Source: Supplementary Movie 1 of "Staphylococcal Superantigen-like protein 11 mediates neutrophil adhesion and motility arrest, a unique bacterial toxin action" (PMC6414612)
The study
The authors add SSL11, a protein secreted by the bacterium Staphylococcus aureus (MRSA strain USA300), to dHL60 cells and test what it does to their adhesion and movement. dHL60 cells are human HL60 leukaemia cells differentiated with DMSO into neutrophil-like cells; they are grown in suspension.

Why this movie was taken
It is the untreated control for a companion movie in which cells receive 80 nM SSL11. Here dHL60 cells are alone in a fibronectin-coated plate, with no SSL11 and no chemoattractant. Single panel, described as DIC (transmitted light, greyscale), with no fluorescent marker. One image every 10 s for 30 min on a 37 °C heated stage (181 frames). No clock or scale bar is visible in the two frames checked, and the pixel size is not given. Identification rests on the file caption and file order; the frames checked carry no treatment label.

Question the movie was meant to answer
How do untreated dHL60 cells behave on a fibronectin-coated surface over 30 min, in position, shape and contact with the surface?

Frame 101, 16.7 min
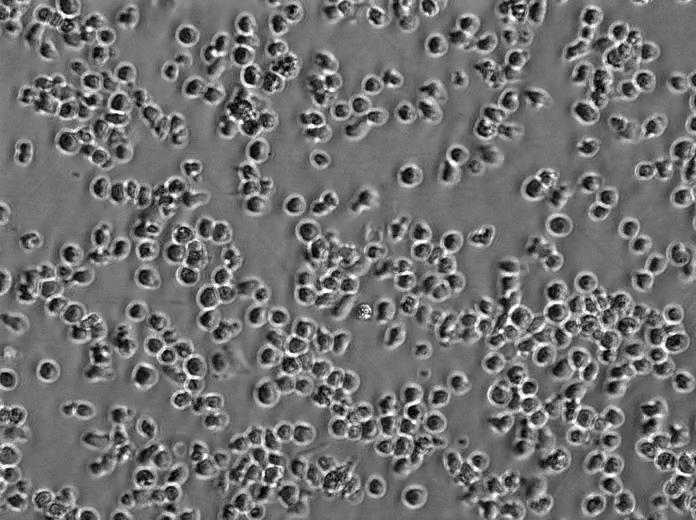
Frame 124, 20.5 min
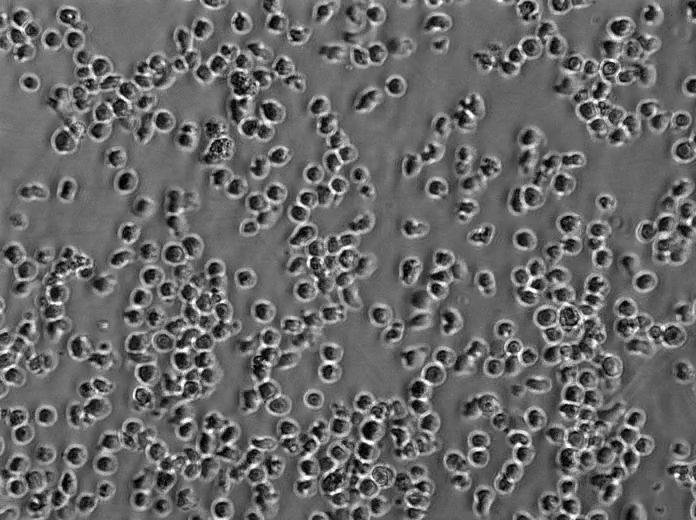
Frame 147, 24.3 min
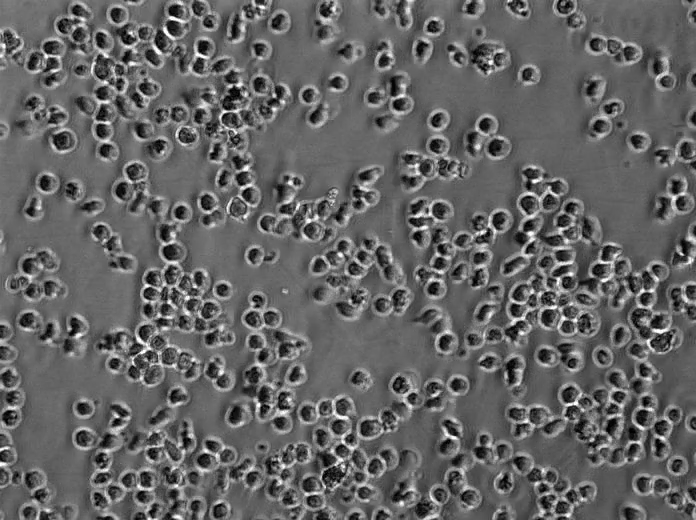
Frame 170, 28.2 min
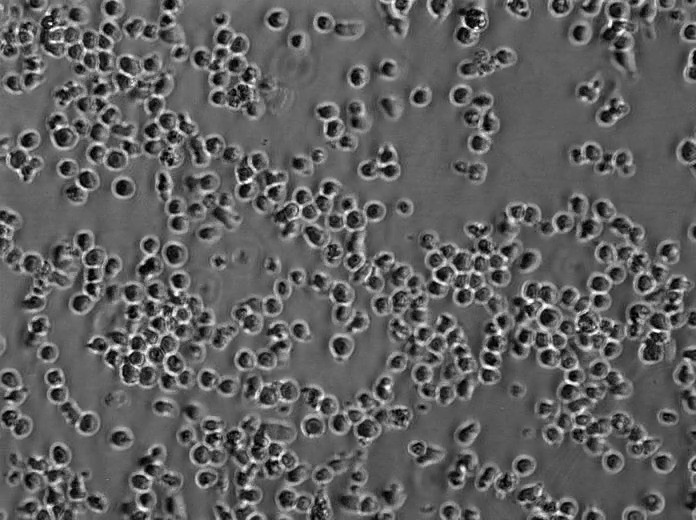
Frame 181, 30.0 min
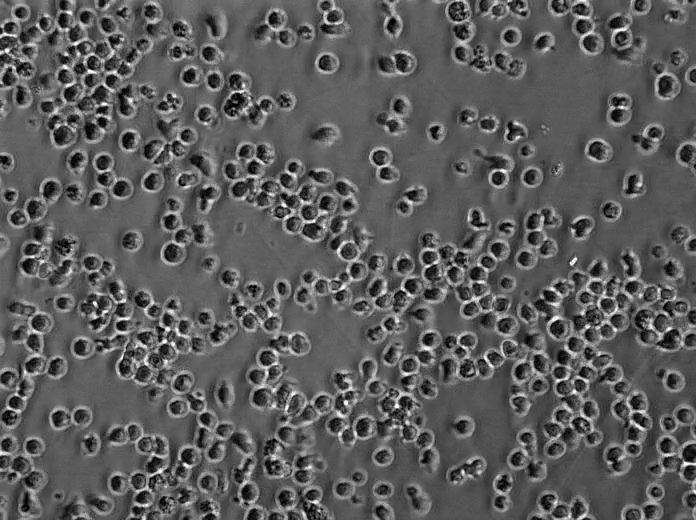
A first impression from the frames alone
A raft packs on the downstream side of a held cell, where jamming should not put it. Seen: at 24.0, 24.3 and 24.8 min the held round cell is at the upstream tip and a tight raft lies beyond it in the drift direction. The notes favour drifting cells jamming against obstacles, but simple jamming should build the queue upstream. Established: leukocytes under flow can form downstream strings by secondary capture, when passing cells briefly tether to an adherent one through L-selectin and PSGL-1. Inference: the raft may reflect brief cell-cell capture, shelter in the held cell's wake, other hidden anchors farther downstream, or a local change of flow direction late in the movie.

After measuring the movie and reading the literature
Cell raft piles up against a second anchor
A packed group of drifting cells that seemed to gather in the lee of one stuck cell also lay directly upstream of a second stuck cell at its far end, so ordinary jamming is the likeliest explanation.

What cannot be tested comes first: this movie has no bead anchors and no adhesion blockade, so the cause of the raft is inferred from where cells sit and move. The other three movies have no directed drift (0 of 3).

Untreated neutrophil-like cells settle and drift slowly across the plate while a minority stay fixed. The first reader saw one packed raft on the downstream side of a fixed cell at 24-25 min and noted that a jam should form upstream.

The sight is real. The fixed cell stays put from frame 32 to 181, 24.0 cells lie below it and 12.1 above in frames 142-151, and free cells still drift down and left. In contact range, though, the held cell has no downstream excess (0.71 and 0.71).

The puzzle shrinks at the far end of the raft. A second large round cell there was also tracked in place from frame 32 to 181, and cells stack on its upstream side from about frame 126. It has 6.2 neighbours upstream and 1.2 downstream within 60 px in frames 145-150. The raft is upstream of this lower anchor, the refutation that the first reader named. Raft cells advance a median 0.70 px per frame against 2.47 just upstream of the held cell.

The wider pattern agrees: 20 of 24 anchors have more contact neighbours upstream and 3 of 24 downstream; without the anchors near this raft, 16 of 20. Of 459 stops about 87 have a slow cell ahead and 37 behind.

Several measurements weaken the reading. About 289 of 459 stops had no slow neighbour. Only 10 of 18 traceable raft cells were first seen upstream of the held cell. The lower anchor had more cells downstream before frame 92. Passage upstream of anchors is not significantly slower (all). Short-window speeds in the raft are high, isolated anchors show no bias at 60 px, and the lower anchor's patch correlation, 0.57, is below the 99th percentile. I therefore hold jamming at about 80%; stickiness or a drifting clump is not excluded.

The paper does not describe drift, anchors or rafts; Fig S1 shows control snapshots only. The nearest opened work is simulated clogging among obstacles (PMC6035199); secondary tethering of neutrophils (PMC5437312) is a different process. Verdict: a real sight, not the exception it seemed, low interest.

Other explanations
(1) Secondary, L-selectin/PSGL-1-like capture by the upper held cell (about 6% as main cause; untested, no blockade in untreated cells). For: downstream excess within 60 px lasting from about frame 107. Against: no contact-range bias (0.71 and 0.71); of 18 stops in the raft area 6 have a slow cell ahead and 1 behind; over the whole movie this cell has more contact neighbours upstream (0.75 and 0.41). (2) Shelter in the wake of the held cell (about 6%): 20 of 24 anchors have more cells upstream, and cells downstream of anchors are not slower (2.45 and 1.90 px/frame, not significant). Not excluded at this site. (3) Late reversal of drift: excluded, direction is (0.68,-0.73) down-left at frames 121 and 147. (4) General cell-cell stickiness or a drifting clump that happens to lie between the two anchors (about 8%): fits the 63% of stops without a slow neighbour no worse; cannot be separated from packing in transmitted light.

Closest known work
PMC6035199 (opened at keyword passages), nearest: simulated disks driven through random fixed obstacles evolve into dense clogged clusters. Same: drifting round bodies clustering among fixed ones; differs: simulation, complete clogging. Left as new: only that untreated dHL60 cells on fibronectin do something similar in one movie. PMC5437312 (opened at keyword passages): flowing neutrophils tether through L-selectin/PSGL-1 to neutrophils already rolling. Same: the rival proposed; differs: selectin surface, imposed flow, blockade. It cites in vivo secondary-capture papers (not opened). PMC4980593 (abstract only): particle deposits on the upstream side of a microfilter; differs: filter and beads. PMC3281875 (abstract only): flow near adherent cells; differs: side-view chamber, tumour cells.

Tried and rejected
Late change of drift direction (rejected). Stage drift (rejected: held cells fixed). Leeward build-up as a general rule (3 of 24 anchors). Claim that most raft cells came from upstream of the held cell: withdrawn, only 10 of 18 traceable cells. Slower passage upstream of anchors: tested, not significant. The plain cross-correlation in a check mixed static and moving cells and understated late drift; replaced by median-subtracted correlation and tracking. Tracking is weak in packed areas (median track 3 detections). Bead or antibody tests cannot be done on these data.

